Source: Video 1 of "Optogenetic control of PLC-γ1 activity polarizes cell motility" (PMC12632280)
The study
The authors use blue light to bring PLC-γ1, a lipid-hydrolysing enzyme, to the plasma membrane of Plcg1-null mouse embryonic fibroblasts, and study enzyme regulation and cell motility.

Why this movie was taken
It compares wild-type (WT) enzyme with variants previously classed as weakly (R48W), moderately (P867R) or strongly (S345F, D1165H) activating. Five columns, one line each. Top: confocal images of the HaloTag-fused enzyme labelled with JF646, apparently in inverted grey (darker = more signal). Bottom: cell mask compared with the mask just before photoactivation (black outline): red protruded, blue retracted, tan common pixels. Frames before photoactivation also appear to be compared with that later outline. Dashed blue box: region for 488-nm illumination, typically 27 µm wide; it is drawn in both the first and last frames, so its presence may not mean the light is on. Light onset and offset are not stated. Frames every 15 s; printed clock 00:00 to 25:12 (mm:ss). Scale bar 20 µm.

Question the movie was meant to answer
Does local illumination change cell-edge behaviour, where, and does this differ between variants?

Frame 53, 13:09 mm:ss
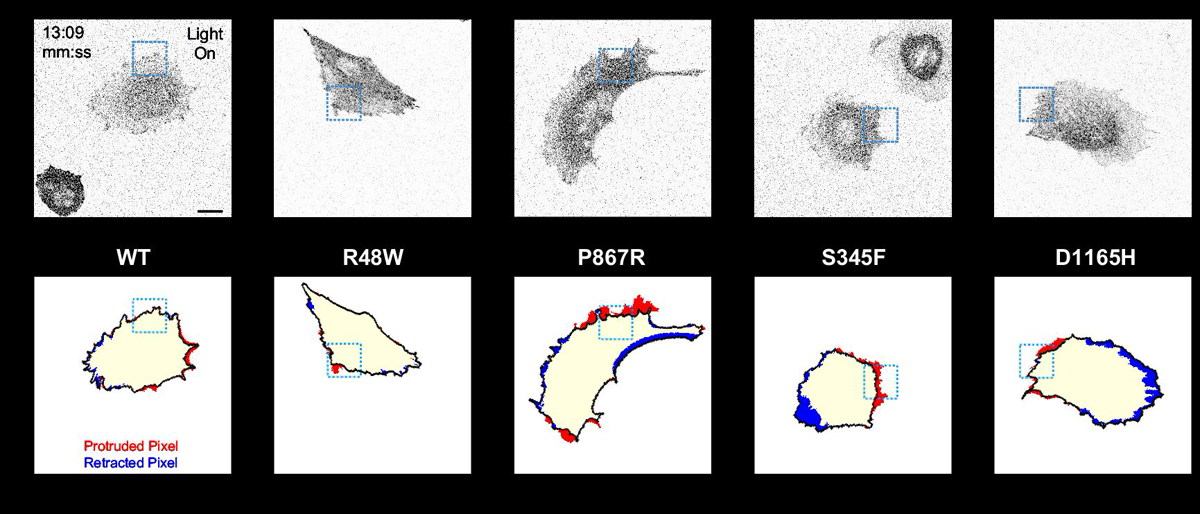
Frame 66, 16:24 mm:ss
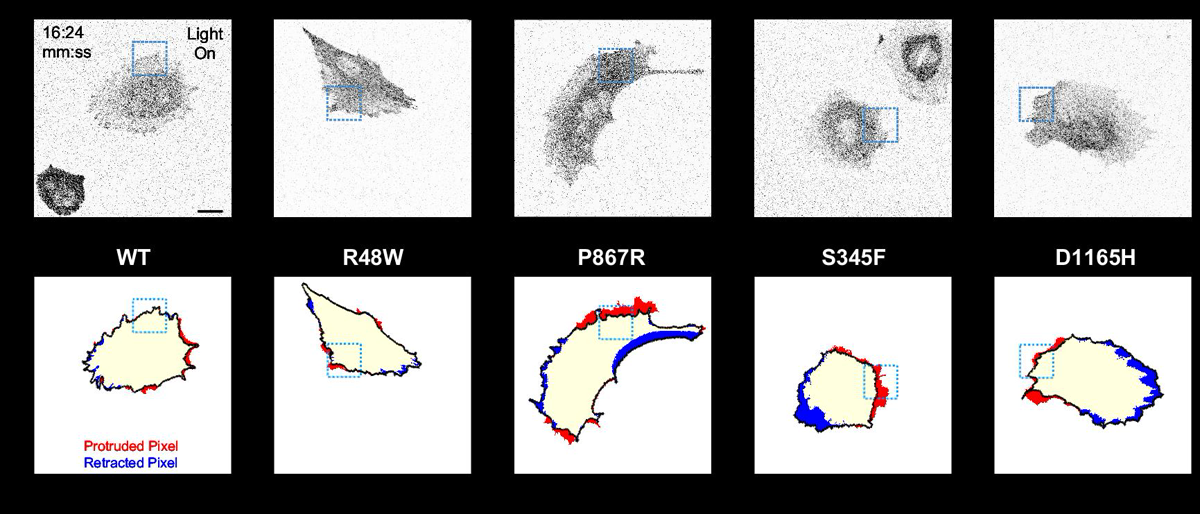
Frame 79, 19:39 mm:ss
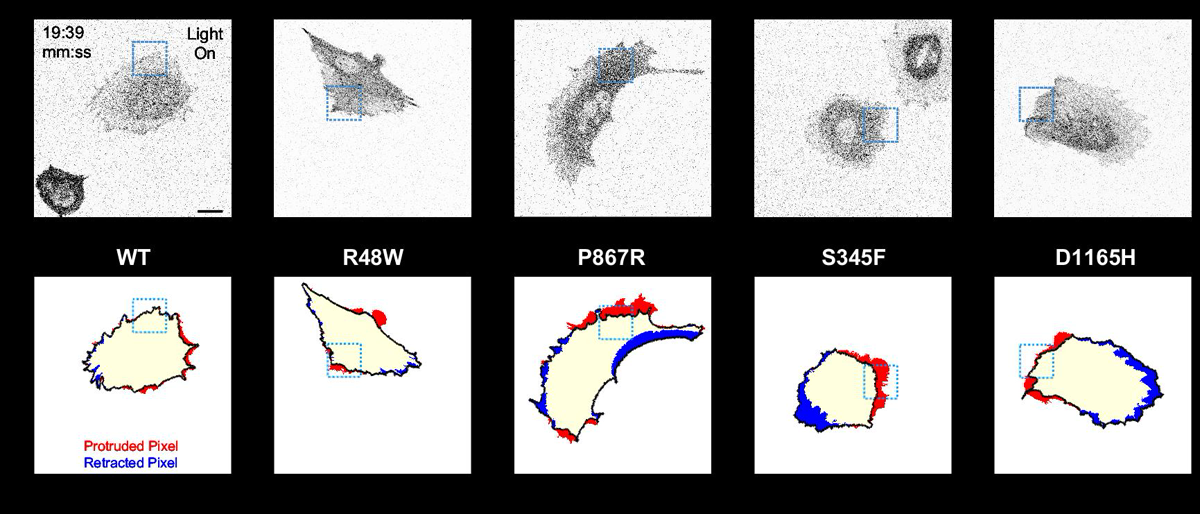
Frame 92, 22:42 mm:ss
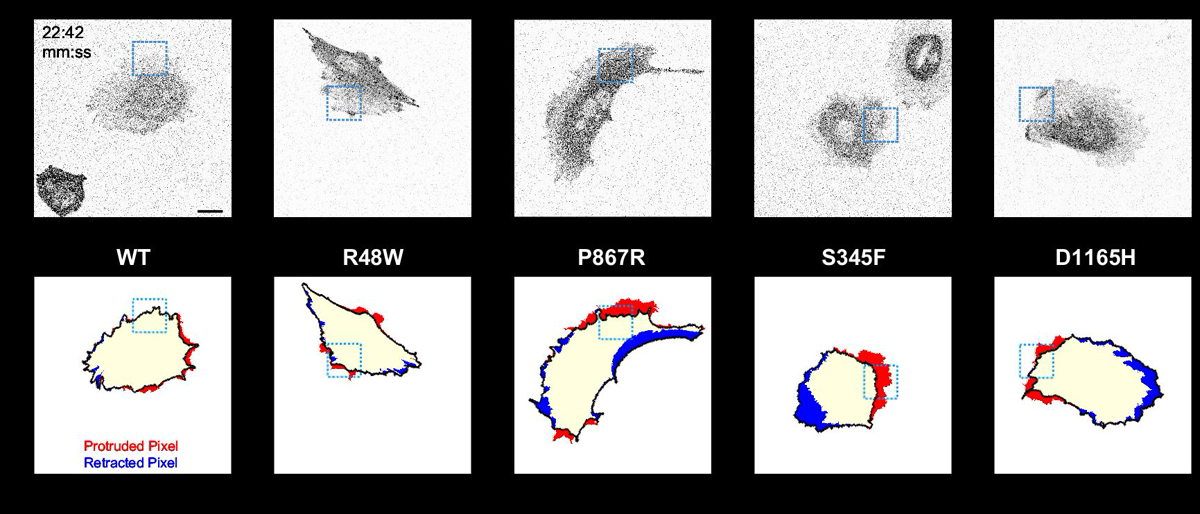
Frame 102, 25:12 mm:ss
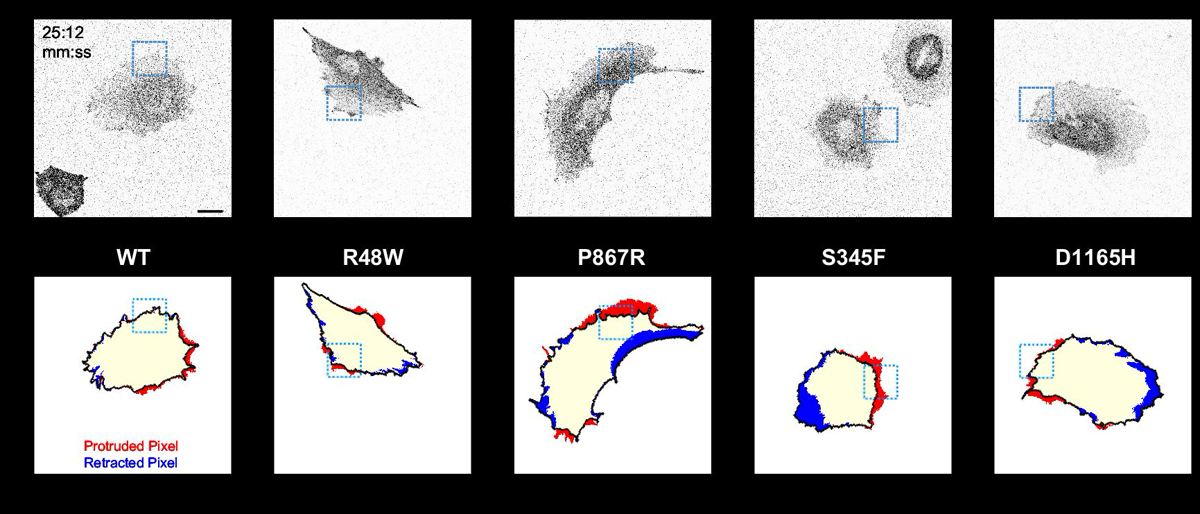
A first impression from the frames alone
Split front: the lit stretch lags while its flanks protrude, then fills in when the light goes off. Under light, D1165H gains ground alternately at the upper shoulder and lower corner, while the edge between them, where enzyme is most enriched, stays fingered. After light-off (between 20:09 and 20:12) that edge fills with a thin, smoother margin by about 21:42. Less enzyme is followed by more edge at the brightest spot, as a biphasic dose response would predict. Protrusion could be best at intermediate activity, with PIP2 depletion or local contraction at the centre and DAG spreading sideways to the shoulders. The strength of this response is inferred, and this front also fluctuates by itself.

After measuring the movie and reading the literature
Ruffling edge gains ground beside the light spot
In the one fibroblast filmed with the D1165H enzyme, net growth under blue light collected on both sides of the lit stretch of edge, while the lit stretch advanced and retreated every few minutes; its larger advance after light-off happened once, so it cannot be told apart from another swing of that cycle.

PLC-gamma1 D1165H was drawn by blue light to one stretch of a fibroblast's edge. The reader saw the flanks advance, the lit centre lag, and the centre fill in once the light went off. What would decide the cause, graded light and repeated light-off in many D1165H cells, cannot be tested: the movies hold one such cell and one light-off.

The split is real in that cell. Late in illumination, net gain per outline pixel was 0.51 in the box and 2.00 around it. The authors draw it: red at both shoulders, almost none at the lit edge.

The lit centre was not simply stalled. Its upper half filled smoothly and fell back five times while lit, about every 2.3-3.5 min. The shoulders do not demonstrably alternate (r = -0.08).

After light-off the lit edge retracted, filled at frames 87-90, peaked at frame 93, then decayed. Here the data cut both ways. In the authors' masks this was the largest swing: peak 118 against 87 px, a rise faster than all 55 in-light windows, and 5.0 min after the previous peak instead of 2.8. In an independent raw-image threshold the peak was not larger (560 against 575 px), and the gain of centre over flanks was no faster than in light (127 against 124 px). One event cannot show that losing enzyme caused it.

The biphasic-dose idea is not supported, though for D1165H it is untested rather than excluded. The centre filled at high enrichment five times. P867R gained mainly inside its box; S345F equally inside and beside. Most of 8-9 S345F cells favour the stronger of two lights. Centre-selective fill-in occurred in 1 of 3 active-variant cells; S345F overshot after light-off too, but in the flanks as well. The S345F + BAPTA-AM cell also has a split front, in print (Fig. 5C), and did not fill in within about 2.5 min of light-off.

I think this is light-driven ruffling with net gain collecting at the shoulders (about 65%; why there is inference). The authors report such waves near the lit region, tie them to ruffling in this video, and plot them past light-off. The nearest outside result is in neutrophils, where Rac rises at the edges of the front but not its centre (PMC10553818). What is left as new is a single larger post-light swing.

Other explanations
1) Biphasic dose (too much enzyme at the centre; the first reader). For: centre lags where enzyme is most enriched; largest rise came as box signal fell from about 62 to 38. Against: the centre also filled at signals of 52-65 in five in-light cycles; in the main movie P867R gained in the box far more than beside it (2.76 against 0.19) and S345F equally (3.99 against 3.80); an S345F cell shows a two-lobed front in the 0.2x-power box (Fig. 3D-E), and of 8-9 S345F cells most gain more at 0.2x than at 0.1x (Fig. 3G-I); the split BAPTA cell did not fill in. These are other variants or treatments, so D1165H itself stays untested. About 12%. 
2) Local inhibition or saturation at the front centre, with freer flanks and a rebound on release. For: fits split, late timing and larger rise. Against: no reporter; fill-in centre-selective in 1 of 3 active cells. About 13%. 
3) General post-light overshoot: the S345F cell also peaked after light-off, in the box (379 against 301 px) and beside it (418 against 367); P867R did not (233 against 243; 88 against 138). Not centre-selective, so it explains the size only. About 7%. 
4) Brightness-driven mask artefact. Against: the edge advances in raw frames while signal falls. Under 3%. 
Fixed retraction fibres or a fold may hold the lower half of the box, which stays near zero; the upper half moves freely, so this is only part of an explanation.

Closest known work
Nearest: PMC12632280 (source, opened in passages and figures): same cell, split and waves plotted; left over are only the post-light size and the biphasic idea. PMC10553818 (opened in passages): optogenetic PI3K in HL-60 cells; Rac does not rise at the exact front centre but rises at the edges of the front, read as saturation or local inhibition; same spatial pattern, different cell, input and readout. PMC4029798 (opened in passages): local photoactivated Rac1 in PC-3 cells gives extension then ruffling while lit, both receding promptly after; no split, no fill-in. PMC12113259 (opened in passages): RhoA GEF switches retraction to protrusion with concentration; high concentration protrudes, and the switch is between cells, not along an edge. PMC10724141, PMC8942371 (abstracts only, not opened): Rac/Rho-coupled protrusion-retraction cycles.

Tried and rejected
Finger index: failed visible cases. First measurement of the other movies hit wrong panels; repeated, but boxes were only partly detected in media-2, media-4 S345F DMSO and Go6976, and media-5 DMSO, so those ratios are not used; pictures are. Enrichment against box area in light: r = -0.18, weak, confounded. Shoulder alternation: not found. Post-light rise compared with all in-light windows: came out against my reading in the authors' masks. Correction to my first draft: media-4 to -6 run about 2.5 min past light-off, not seconds (Fig. 5B).

